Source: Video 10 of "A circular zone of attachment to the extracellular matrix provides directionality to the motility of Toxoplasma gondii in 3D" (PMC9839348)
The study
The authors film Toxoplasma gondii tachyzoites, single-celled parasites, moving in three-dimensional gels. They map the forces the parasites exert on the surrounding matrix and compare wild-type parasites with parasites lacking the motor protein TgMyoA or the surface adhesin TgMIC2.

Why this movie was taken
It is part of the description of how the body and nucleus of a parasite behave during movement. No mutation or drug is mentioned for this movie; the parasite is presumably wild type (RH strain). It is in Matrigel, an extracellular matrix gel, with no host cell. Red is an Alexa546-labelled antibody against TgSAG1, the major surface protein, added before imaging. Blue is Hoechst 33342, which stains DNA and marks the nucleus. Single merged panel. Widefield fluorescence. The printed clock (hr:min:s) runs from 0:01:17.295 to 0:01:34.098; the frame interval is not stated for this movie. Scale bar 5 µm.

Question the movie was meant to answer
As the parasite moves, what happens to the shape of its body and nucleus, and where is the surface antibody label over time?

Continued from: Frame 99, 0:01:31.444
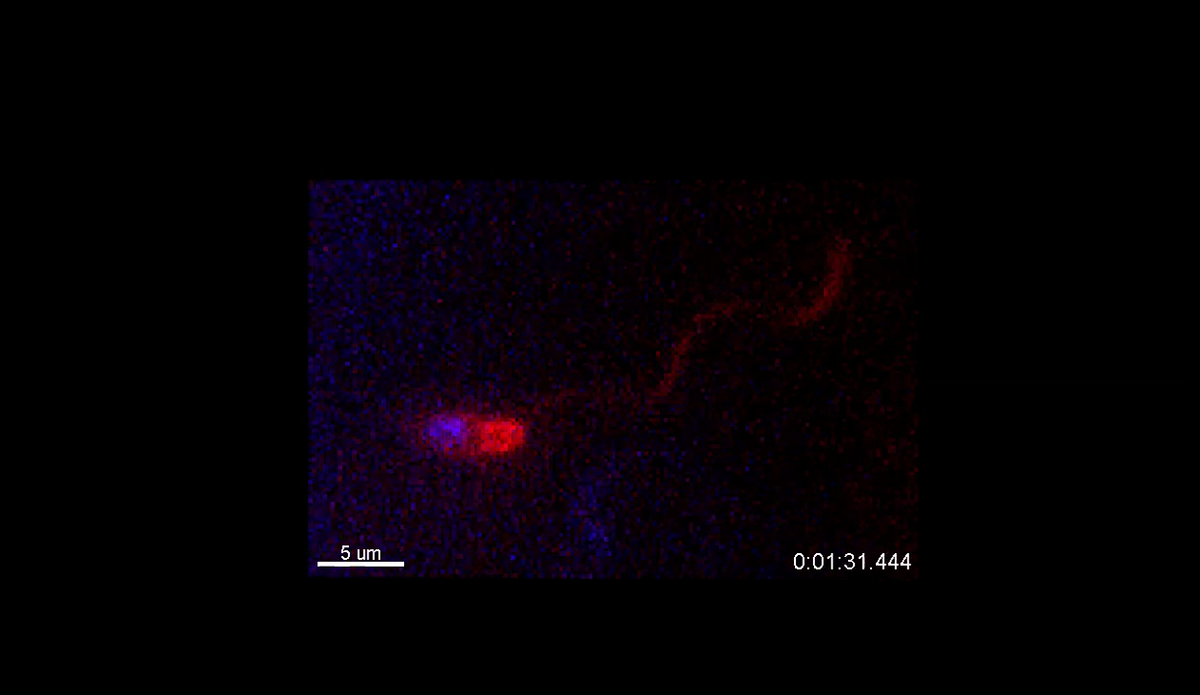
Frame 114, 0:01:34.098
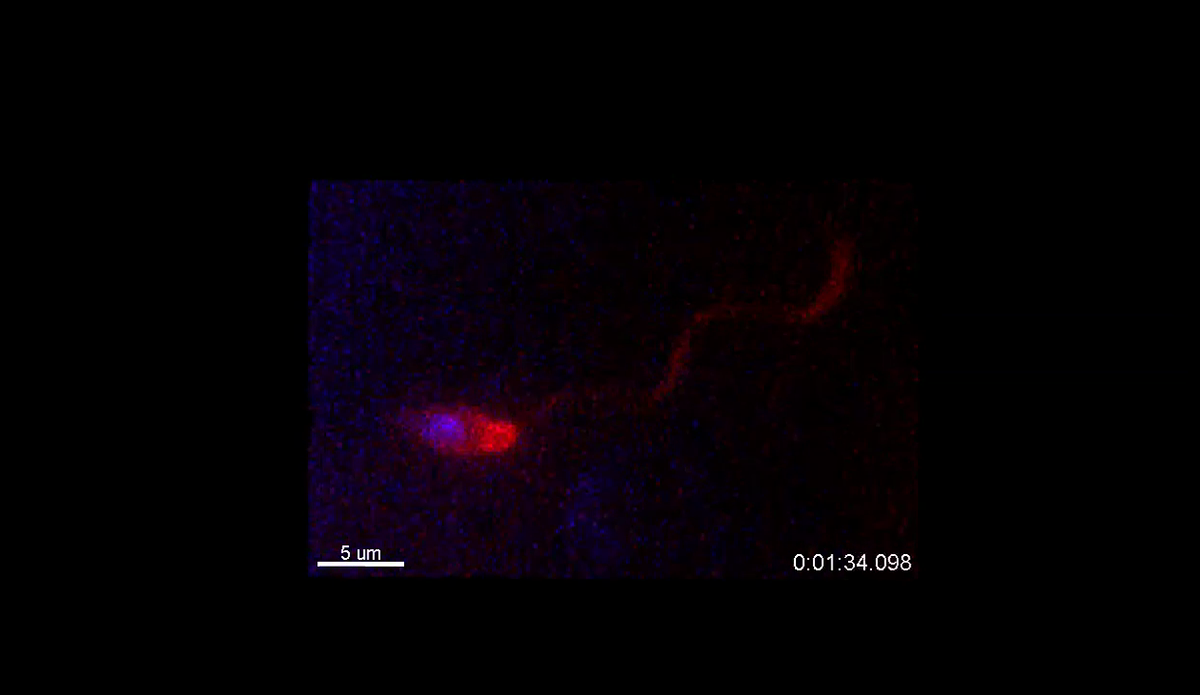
The parasite is drawing its rear up behind the nucleus, after a brief hesitation. The posterior end advances only about 0.1 µm between 0:01:31.444 and 0:01:33.213, in a picture that is newly refreshed, then about 0.35 µm in the last 0.9 s. Because both ends of that slow interval are real exposures, some unevenness in gliding is real, as is known for tachyzoites in Matrigel, which alternate bursts and temporary pauses (PMC3906025). Stillness seen only in held pictures adds nothing to this.

The nucleus moves less in the last step, about 0.2 µm, and stays compact, about 2.5 by 1.8 µm in outer outline, the same as before it was drawn out. It has therefore kept its recovered proportions in new exposures, as expected if the stretch was temporary. The front of the strong TgSAG1 label again barely moves in the gel, so the posterior cap shortens as the rear closes on it, probably because antibody-bound surface is held back or swept toward the posterior. Dimmer TgSAG1 label surrounds the nucleus, making the body there broader than the cap, with no sharp waist; focus could contribute. The thin strand still points toward the older trail, consistent with continued shedding.

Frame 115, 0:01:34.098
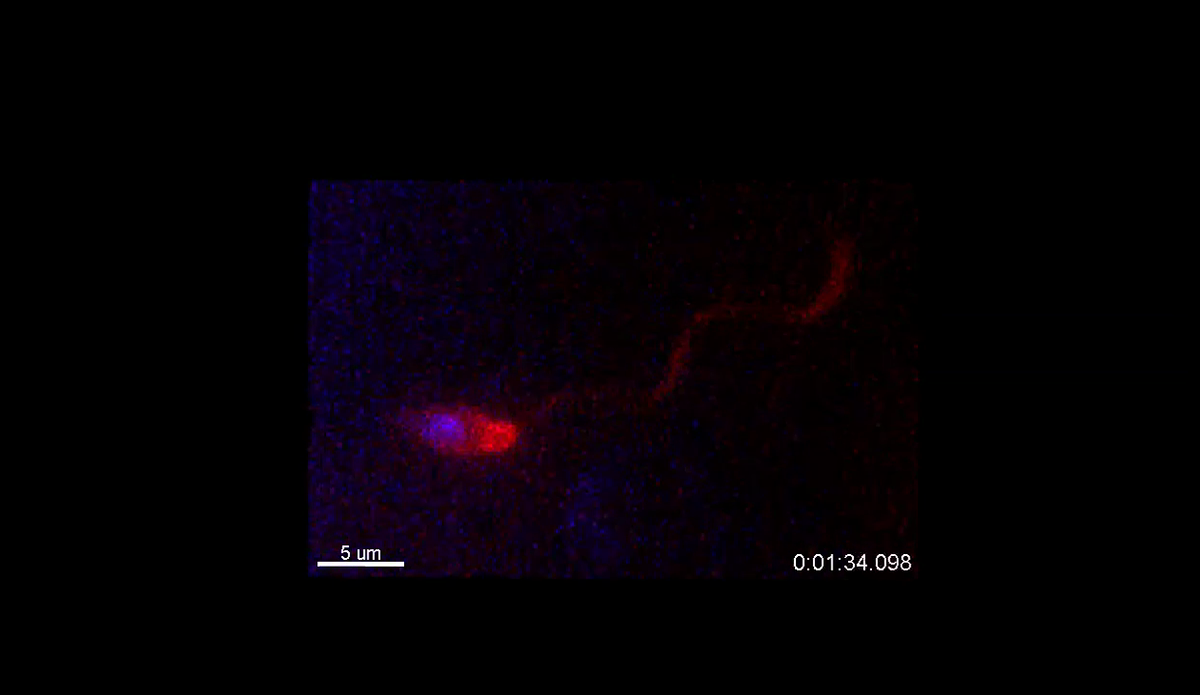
The tachyzoite gives no new evidence of movement or rest, because the clock still reads 0:01:34.098 and this is the movie's last moment held on screen. The round nucleus, the TgSAG1-rich posterior cap and the shed trail all keep their places.

The sequence therefore ends with the nucleus compact and ahead of a shortened cap. The best-supported result is that antibody-bound surface protein stays concentrated at the posterior, and a trail of it marks the path through the gel, while the cell glides slowly and somewhat unevenly. The nucleus probably stretched forward, moved ahead of the rear and then rounded up, as expected if it was squeezed through a narrow point. But no sharp waist was ever resolved, so neither a constriction nor its cause, whether a matrix pore or a ring of motor-driven adhesion, is established by this movie alone.

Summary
A *Toxoplasma* tachyzoite glides when TgMyoA beneath its membrane drives actin rearward and adhesins transmit that force to the matrix (known from other work; neither is labelled here). This parasite's nucleus moved about 3.4 µm in 17 s, nuclear end first, leaving a TgSAG1 trail that shifted only about 0.3 µm. At about 0.2 µm/s it was slow; tachyzoites in Matrigel average about 0.6 µm/s (PMC3906025). It covered most of that distance by 0:01:26, at about 0.3 µm/s, then slowed to about 0.1 µm/s. Most apparent pauses are pictures held over two clock readings, but a near-halt between 0:01:31.4 and 0:01:33.2 is real. The long axis swung by nearly 40°, mostly before 0:01:26. From 0:01:17 to 0:01:21 the nucleus lay partly within the labelled zone while the rear closed slightly on it (4.0 to 3.6 µm). At 0:01:22.601 the nucleus became long and narrow with a dim forward extension, and by 0:01:24.369 most DNA signal lay ahead of the strong label, 4.4 µm from the rear. The nucleus was compact again by 0:01:26.138 and ended with its starting proportions. Meanwhile the strong label shortened from about 4.5 to 2.8 µm (at half brightness), forming a posterior cap, with a faint strand joining it to the trail.

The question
The movie answers this partly. The label result is clear: TgSAG1 antibody is posterior-biased from the start, becomes a tighter posterior cap (compare 0:01:26.138 with 0:01:34.098) and trails behind the cell. The body changes from a tapered form (0:01:23.485) to two apparent lobes (0:01:34.098). The nucleus elongates forward, then becomes compact, as if squeezed through a narrow point. That cause is weaker: the elongation rests on one exposure, no waist is resolved, the body swings, and focus or roll could contribute. In the study's brightfield Video 3, by contrast, a parasite threads through a sharp, visible waist, so such constrictions do occur in this system. The nucleus-to-rear distance is also similar at the start and end (about 4.0 and 4.2 µm); the lasting change is label withdrawing behind the nucleus.

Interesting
First, the front edge of the strong label stays within about 0.4 µm of one place in the gel from about 0:01:22.6 to the end while the rear closes on it. It may mark a ring of attachment holding the surface back (moderately sure of the observation, unsure of the cause). During host-cell invasion the nucleus is known to be squeezed at a ring-like junction (PMC6893294); whether this boundary is comparable is a guess. Imaging label with matrix beads in wild-type, TgMyoA- and TgMIC2-deficient parasites would test this.

Second, TgSAG1 lacks a direct motor link, yet it is concentrated posteriorly and left in a trail (confident). In other work anti-SAG1 antibody also caps at the basal pole and appears in trails, and endocytosis is proposed to support the rearward membrane flow (PMC6611640). Membrane flow, matrix drag or antibody crosslinking could each carry it here. Comparing Fab fragments, whole antibody and a tagged TgSAG1 would separate these.

Third, gliding slows to about 0.1 µm/s after about 0:01:26, once the nucleus has moved ahead of the strong label. Drawing the broad rear through may limit speed, but speed also rises and falls normally in Matrigel (PMC3906025), and one slow cell cannot separate them (low confidence). Tracking speed against nuclear and rear passage in many parasites, across gel densities, would test this.

